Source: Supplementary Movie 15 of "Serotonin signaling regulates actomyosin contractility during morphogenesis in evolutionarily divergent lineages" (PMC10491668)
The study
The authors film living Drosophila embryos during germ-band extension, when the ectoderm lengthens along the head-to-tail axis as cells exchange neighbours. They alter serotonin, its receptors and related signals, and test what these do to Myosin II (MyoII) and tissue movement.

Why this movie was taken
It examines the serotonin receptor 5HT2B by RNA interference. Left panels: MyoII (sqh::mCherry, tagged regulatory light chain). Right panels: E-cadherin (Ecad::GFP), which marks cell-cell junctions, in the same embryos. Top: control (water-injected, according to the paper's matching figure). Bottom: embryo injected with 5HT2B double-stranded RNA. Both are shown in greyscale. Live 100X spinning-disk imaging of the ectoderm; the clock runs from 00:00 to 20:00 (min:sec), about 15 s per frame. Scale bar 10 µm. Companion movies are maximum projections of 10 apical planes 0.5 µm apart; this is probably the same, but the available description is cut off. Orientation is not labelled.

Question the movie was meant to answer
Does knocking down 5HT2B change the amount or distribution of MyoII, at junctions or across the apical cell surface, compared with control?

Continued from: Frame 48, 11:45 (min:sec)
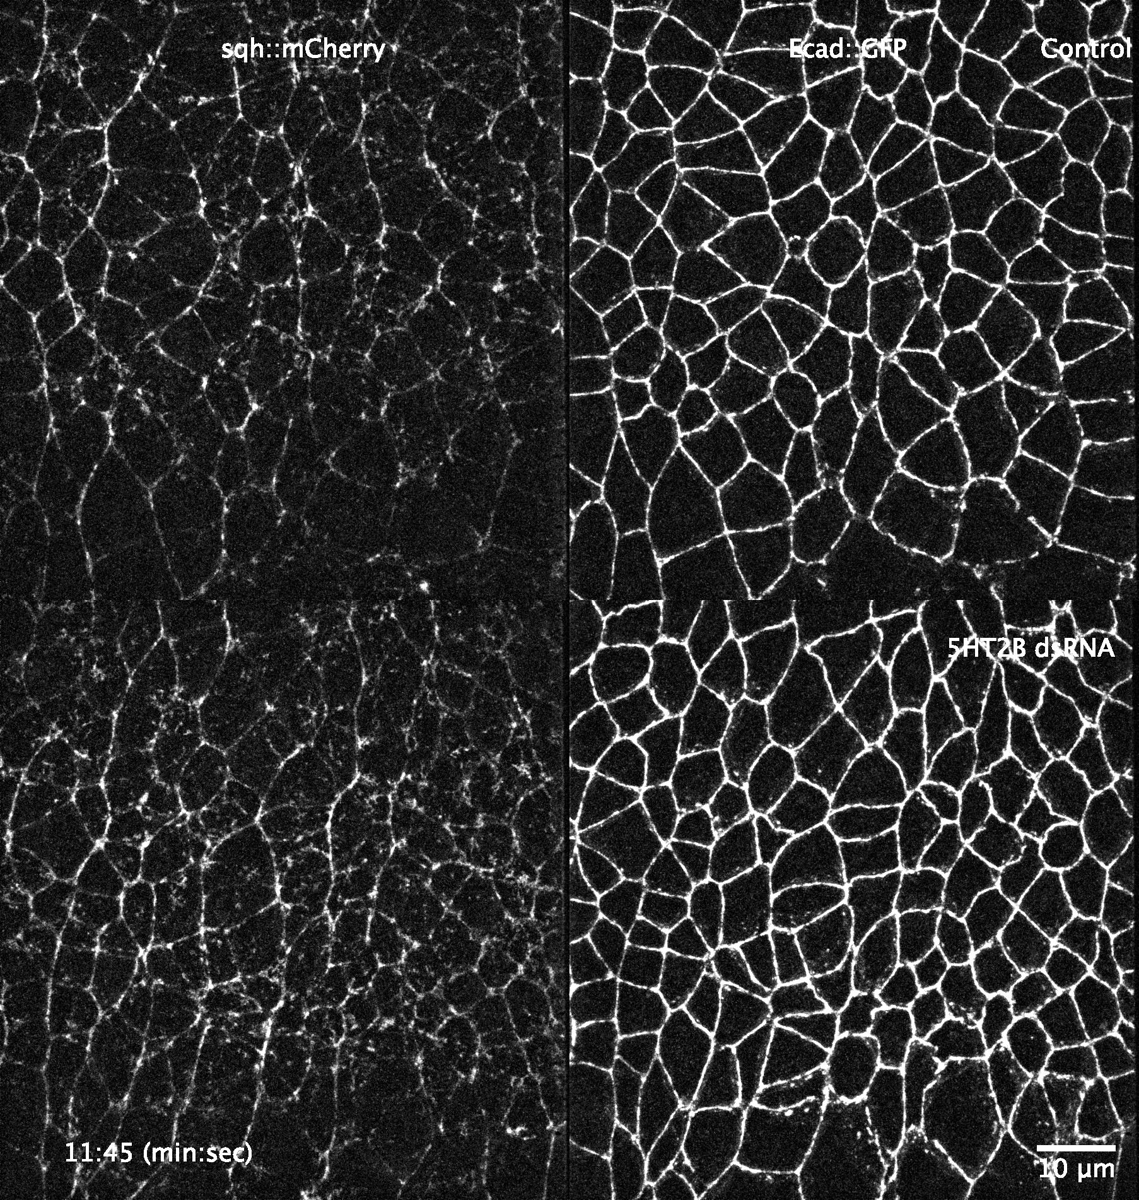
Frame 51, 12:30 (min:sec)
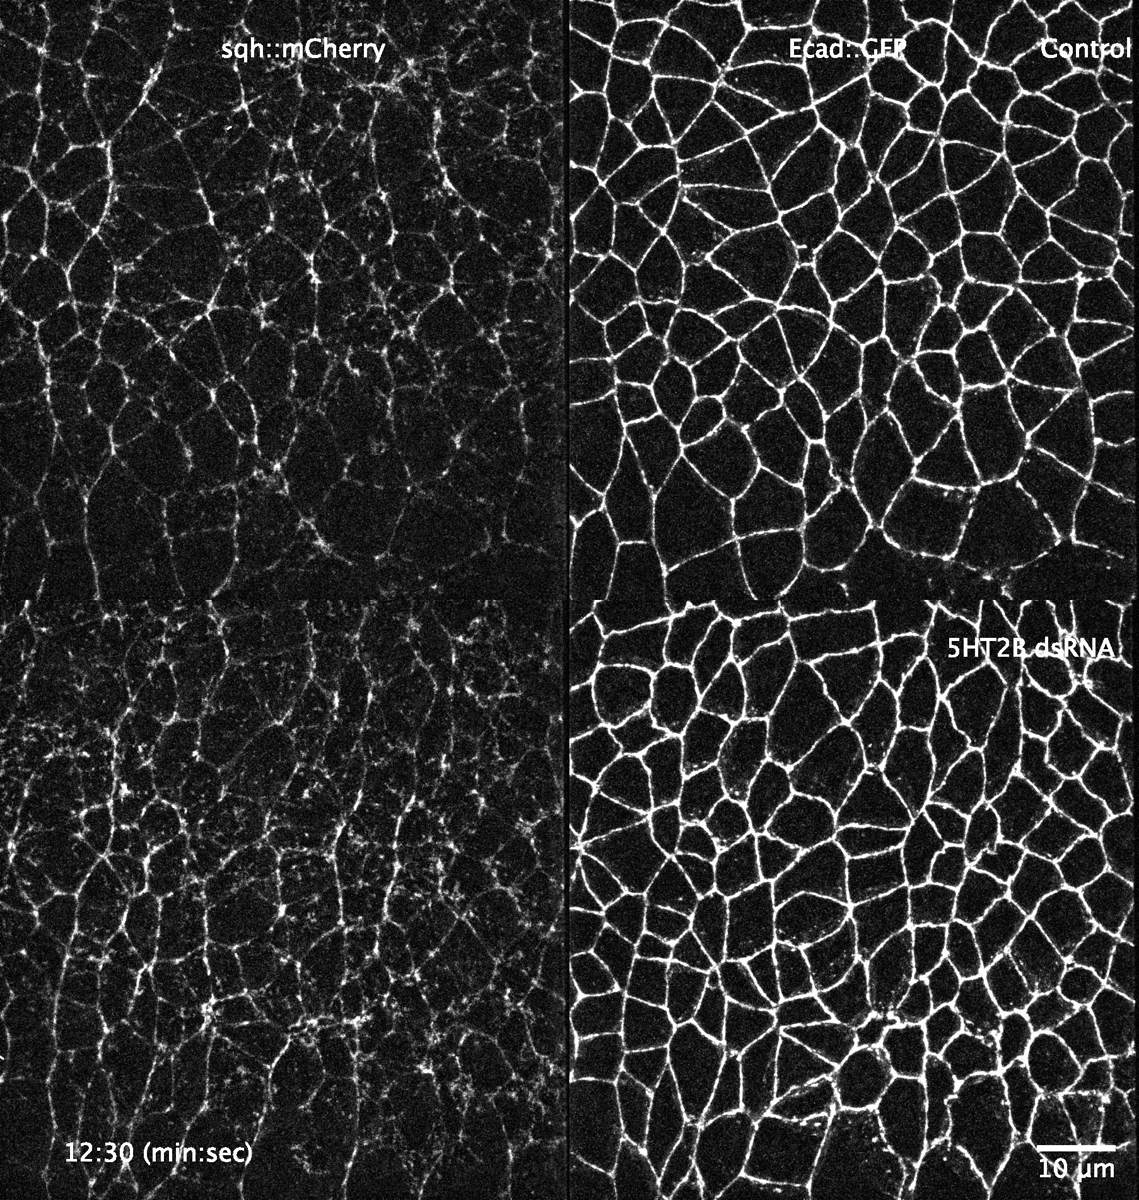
Medial-apical MyoII is firing again in the 5HT2B-depleted embryo, and this pulse sits on a contracting boundary. Beside the rounded cells near the stretched population, MyoII gathers into a bright band by 12:30. The E-cadherin contacts beneath it had turned broken and beaded from about 12:00, and a small cell there is pinched into a crumpled apex, as expected if local contraction outpaces membrane removal. Another focus forms where the wedge-shaped cells converge at their midline-side end, the opposite end from the star-shaped focus of 11:00. The short contact that opened there persists, so the vertex holds strong MyoII while it rearranges. Farther out, the hooked contact gives way to a narrow, kinked outline, so that deformation is only partly relaxing. The long MyoII lines persist.

In control, mid-field clusters thin while junctional lines remain, and the rounded cell becomes polygonal as its buckled neighbour smooths, suggesting relaxation. MyoII clusters now reach the borders of large midline-side cells by 12:15–12:30, where they had been nearly absent. Depleted MyoII remains richer medially, but control's continuing spread toward the midline keeps a stage difference plausible.

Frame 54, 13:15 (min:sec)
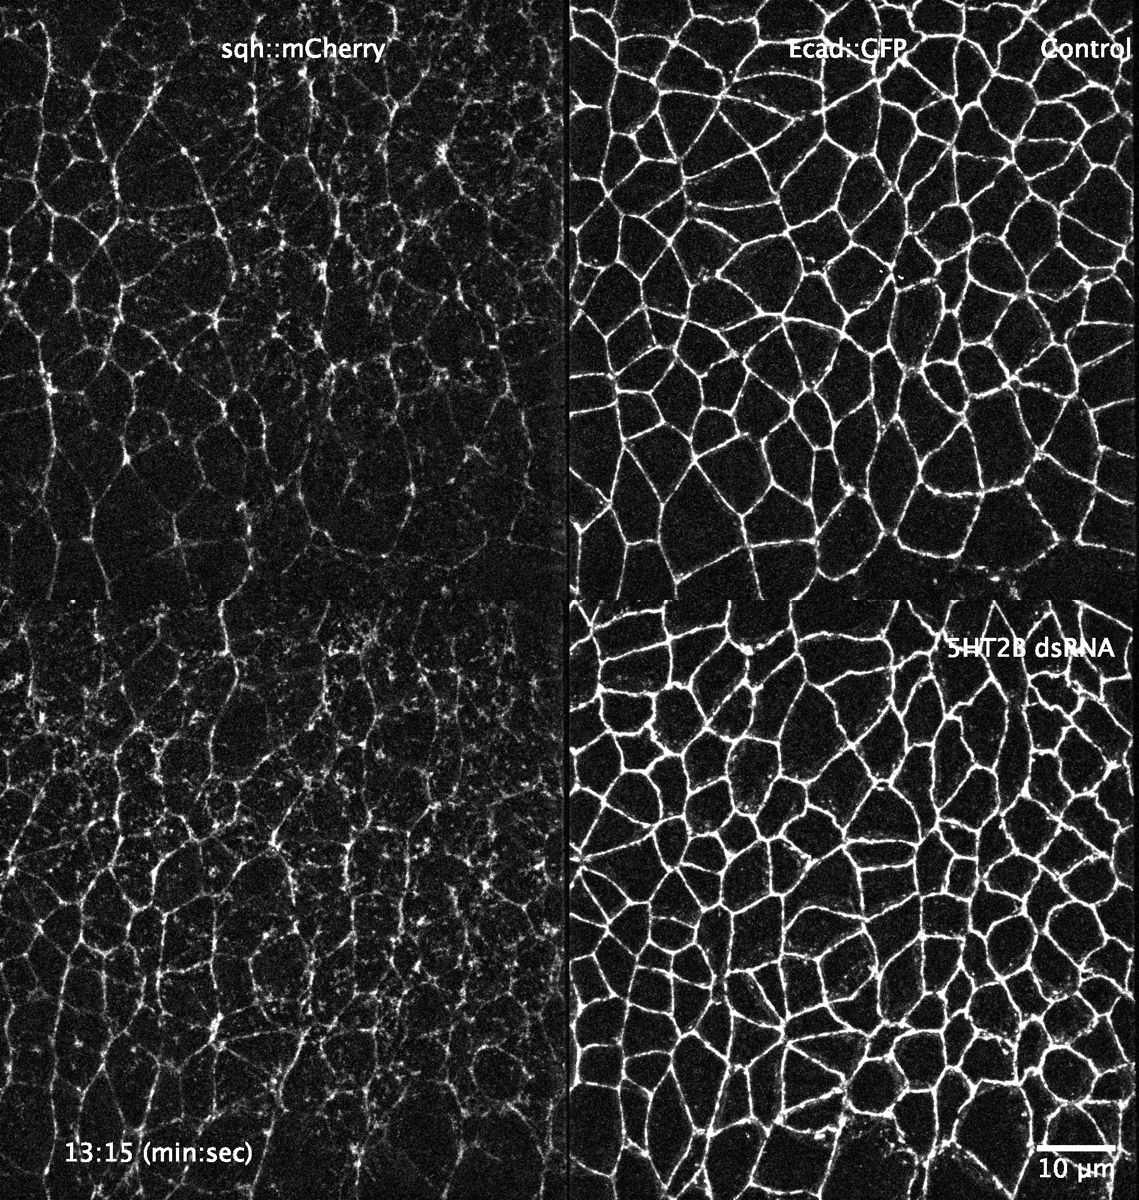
The 5HT2B-depleted embryo is coming out of its local pulse near the stretched population while medial-apical MyoII builds up more broadly elsewhere. The bright MyoII band there disperses by 13:15. Below it, the broken, beaded E-cadherin contacts become more continuous around small cells, so the boundary is partly recovering rather than tearing; some crumpling remains. MyoII clusters reach their widest extent so far across the mid-field and farther from the midline, where a few cells have wavy contacts, probably because contraction again outpaces membrane removal. Several wedge cells still share their midline-side meeting point, and the once-collapsed apex stays open as a wedge with a punctate lower border.

In control, the clusters that had reached the midline-side cells fade, leaving thin junctional MyoII, so that advance was at least partly a pulse. Farther from the midline, one MyoII line sharpens and clusters gather near a narrow cell with a punctate E-cadherin border. Two more mid-field exchanges complete there, each opening a new contact between cells brought together across the embryo.

Depleted MyoII is richer mainly medially at this moment; its junctional lines look less dominant. The size of the difference therefore still depends on pool and pulse phase.

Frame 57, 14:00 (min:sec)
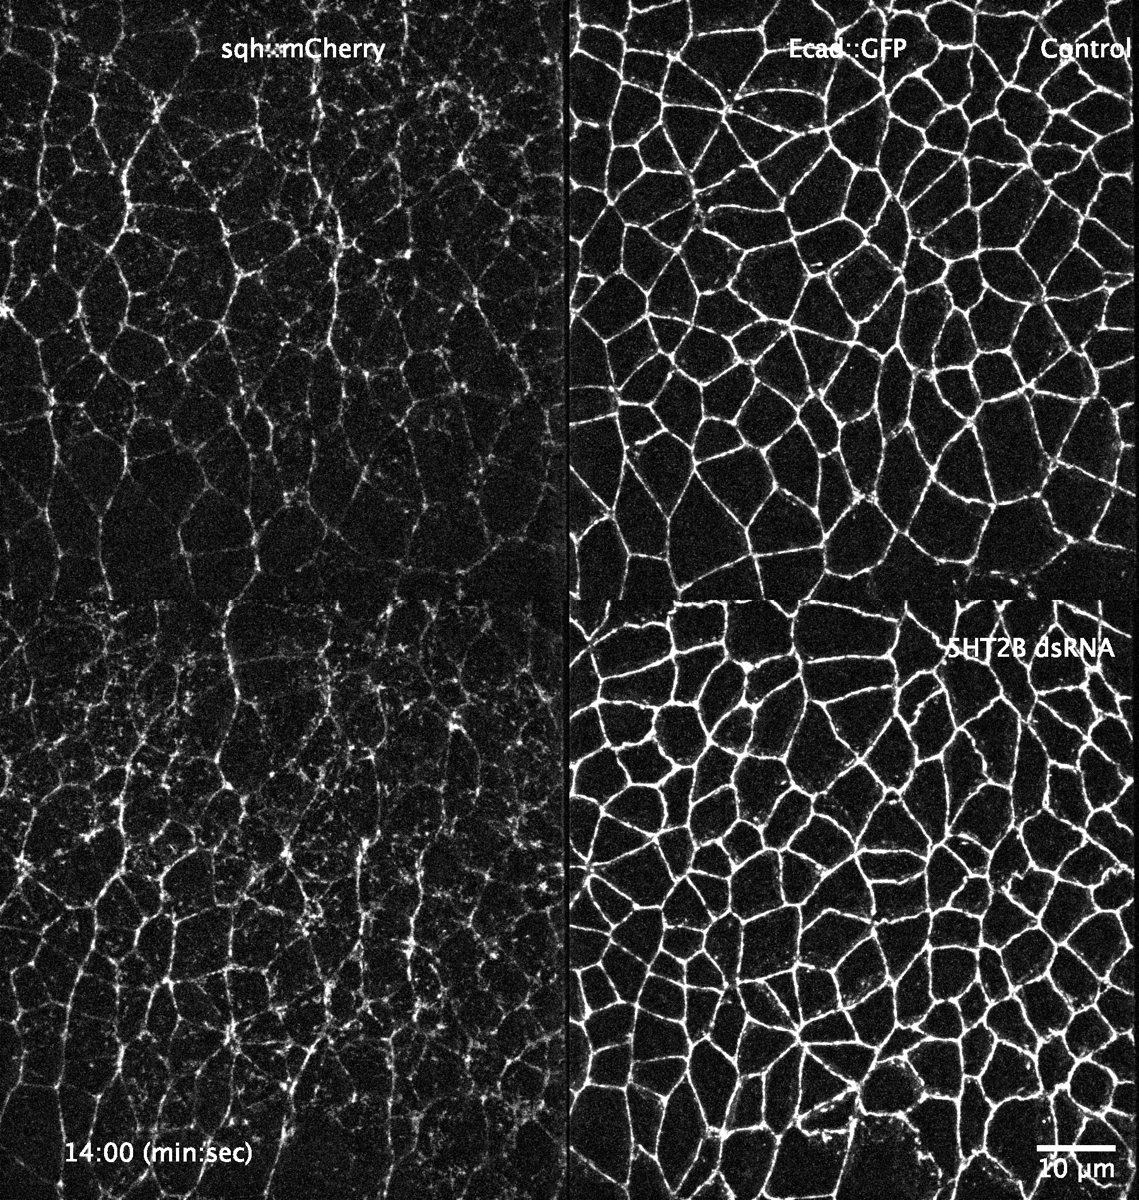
The 5HT2B-depleted ectoderm is moving MyoII from a broad medial-apical field into fewer foci and bright junctional segments. Clusters that filled the mid-field at 13:15 thin in places by 14:00, while short stretches of the head-to-tail-facing contacts intensify, and a nearby E-cadherin contact crumples, probably from local shortening. MyoII is again star-shaped where the wedge-shaped cells meet at their midline-side end, and one wedge becomes slimmer. Most of that rosette remains gathered at one point, apart from the short contact that opened at 11:45. Farther from the midline, contacts draw together into what looks like a four-way vertex, a possible exchange intermediate. The once-ruffled apex stays open as an angular wedge, which again argues against steady ingression.

In control, mid-field clusters also fade as MyoII lines sharpen, and another exchange opens a new contact. New clusters gather farther from the midline, close to a small cell whose border becomes wavy.

Both embryos thus favour junctions at this moment. MyoII remains richer in the depleted embryo, mainly medially, while its junctional excess over control is modest.

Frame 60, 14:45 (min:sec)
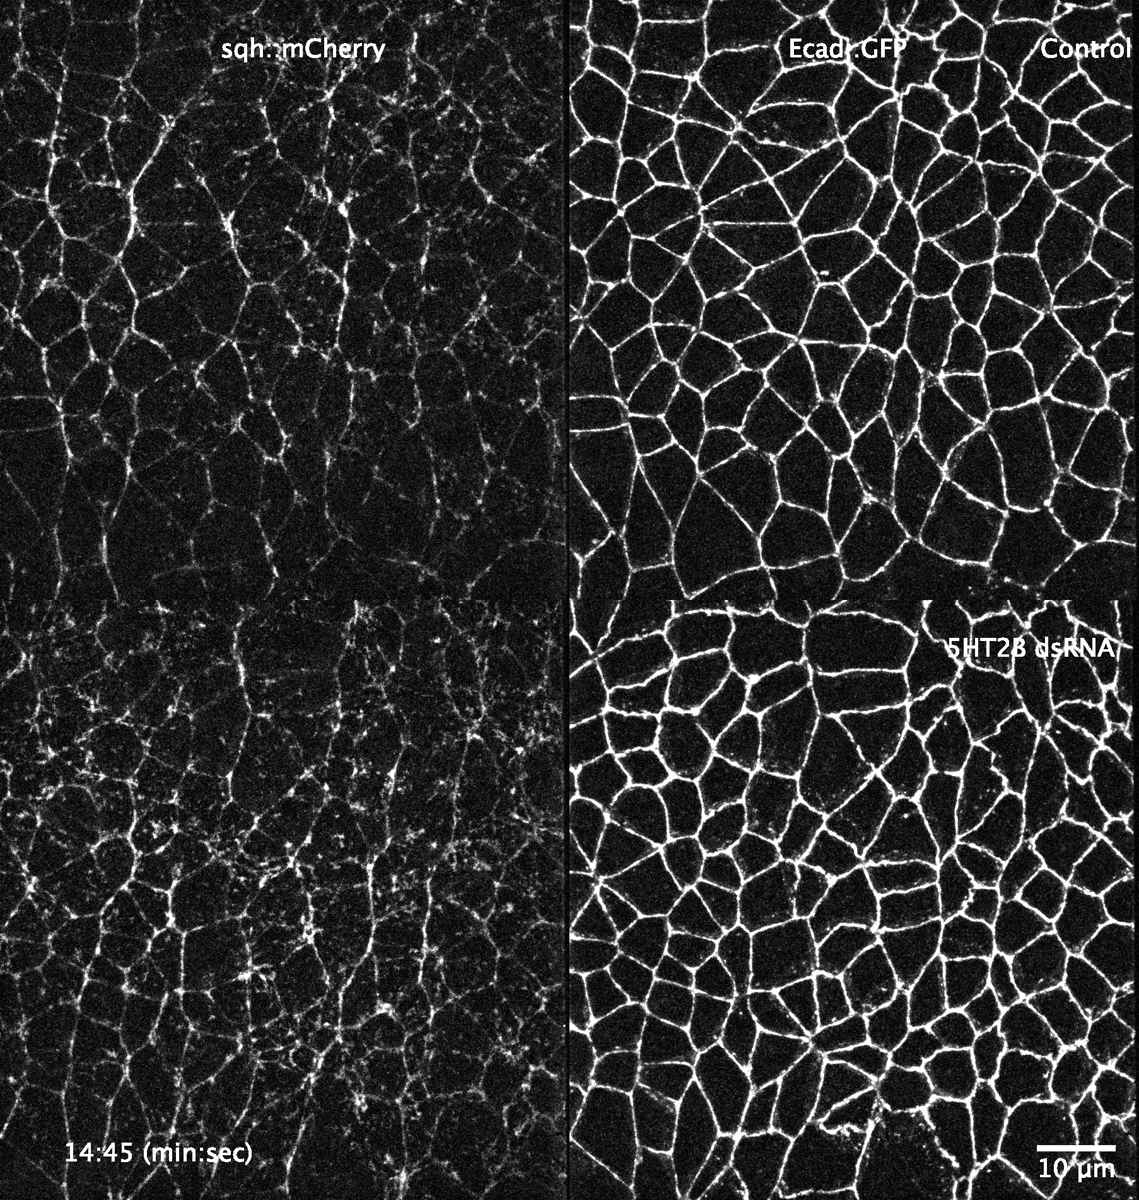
Both ectoderms keep trading MyoII between medial and junctional pools. In control, the medial clusters farther from the midline persist to 14:30, then thin as MyoII sharpens on several head-to-tail-facing contacts by 14:45. That sequence fits medial flow feeding junctions, but local reassembly would look the same.

In the 5HT2B-depleted embryo, a strong MyoII focus in the mid-field appears from 14:15 and turns into a bright junctional segment, while other clusters gather toward the midline. E-cadherin contacts newly crumple in several mid-field cells as an earlier hooked contact straightens, so buckling is again temporary and moves between cells. At the outer end of the wedge cells, a pair of former neighbours stays apart and a new contact of 1–2 µm opens between the cells above and below, so that meeting point is resolving. The midline-side vertex remains mostly gathered, as does the four-way vertex farther out. The once-ruffled apex remains a wedge, whereas a ragged midline cell border beside it becomes more continuous.

Cells farther from the midline still advance toward slower midline-side cells in both embryos. Depleted MyoII remains clearly richer medially, while control's brightest junctions now approach it.

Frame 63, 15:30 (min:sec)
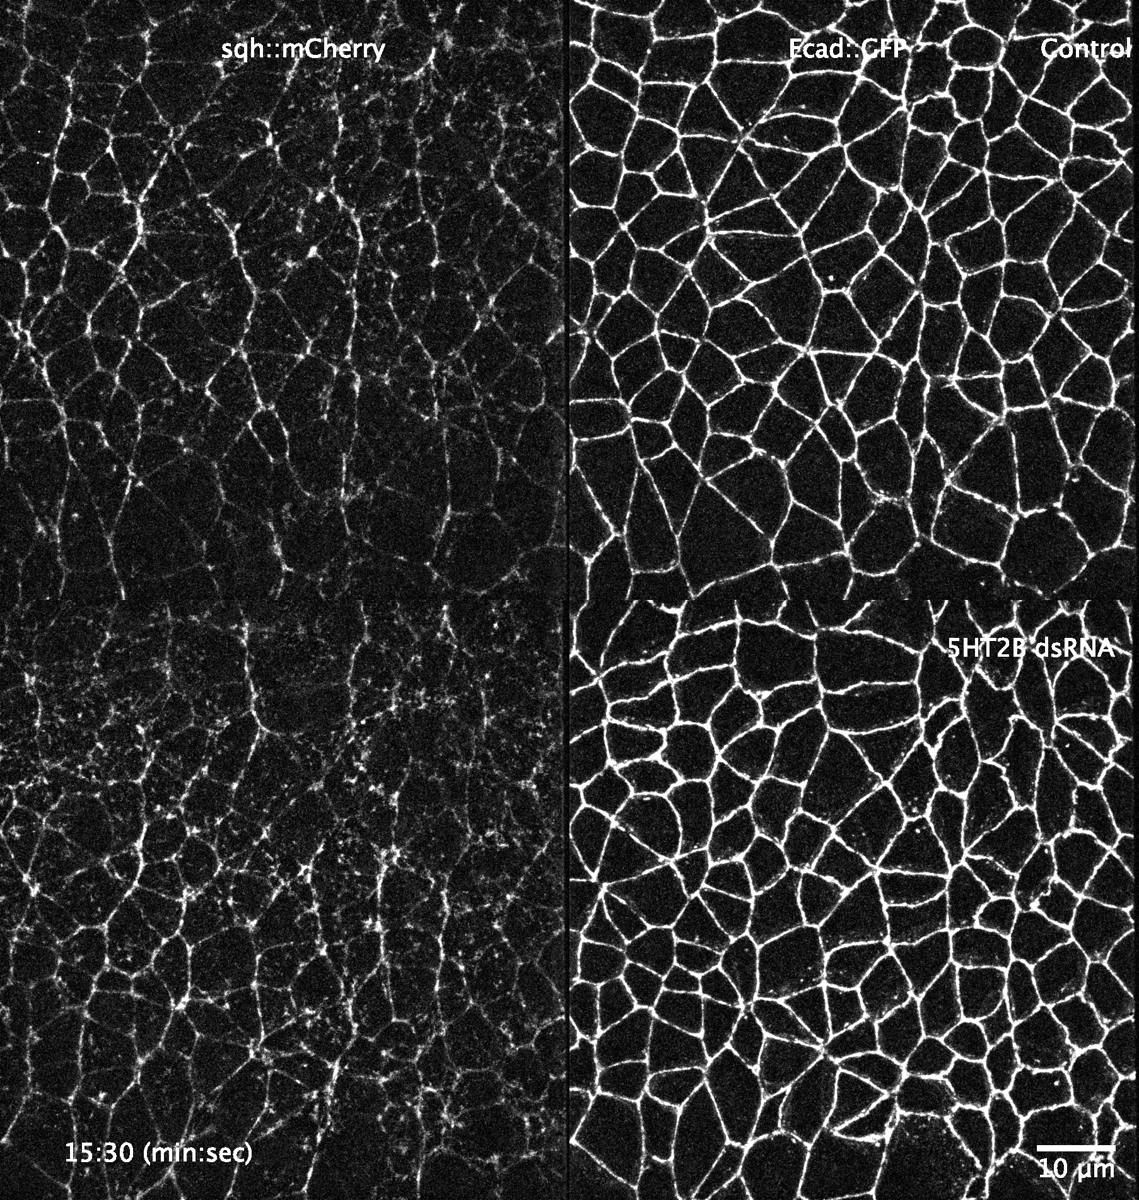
The 5HT2B-depleted ectoderm is partly relaxing. Coarse MyoII foci nearer the midline thin from 15:00, and medial clusters become finer and more prominent farther from it, while several head-to-tail-facing contacts keep bright MyoII. Mid-field E-cadherin contacts that had crumpled beside compact cells straighten by 15:15–15:30, as expected once the local inward pull eases. One contact nearby stays kinked, so relaxation is not uniform.

The wedge cells still converge on their midline-side vertex, where the contact that opened at 11:45 has lengthened to nearly 3 µm without yet freeing the others. At their outer end, MyoII-rich contacts still radiate from a small area, but the new contact there persists, so that exchange has held. The once-ruffled apex remains a wedge.

In control, MyoII lines persist and extend along more borders of the large midline-side cells, with medial clusters farther out. A buckled mid-field contact smooths as another, bordering a rounded midline-side cell, turns punctate beside gathered MyoII. Depleted MyoII remains richer medially, but the junctional gap is small, and control's slow advance toward the midline keeps a stage difference plausible.

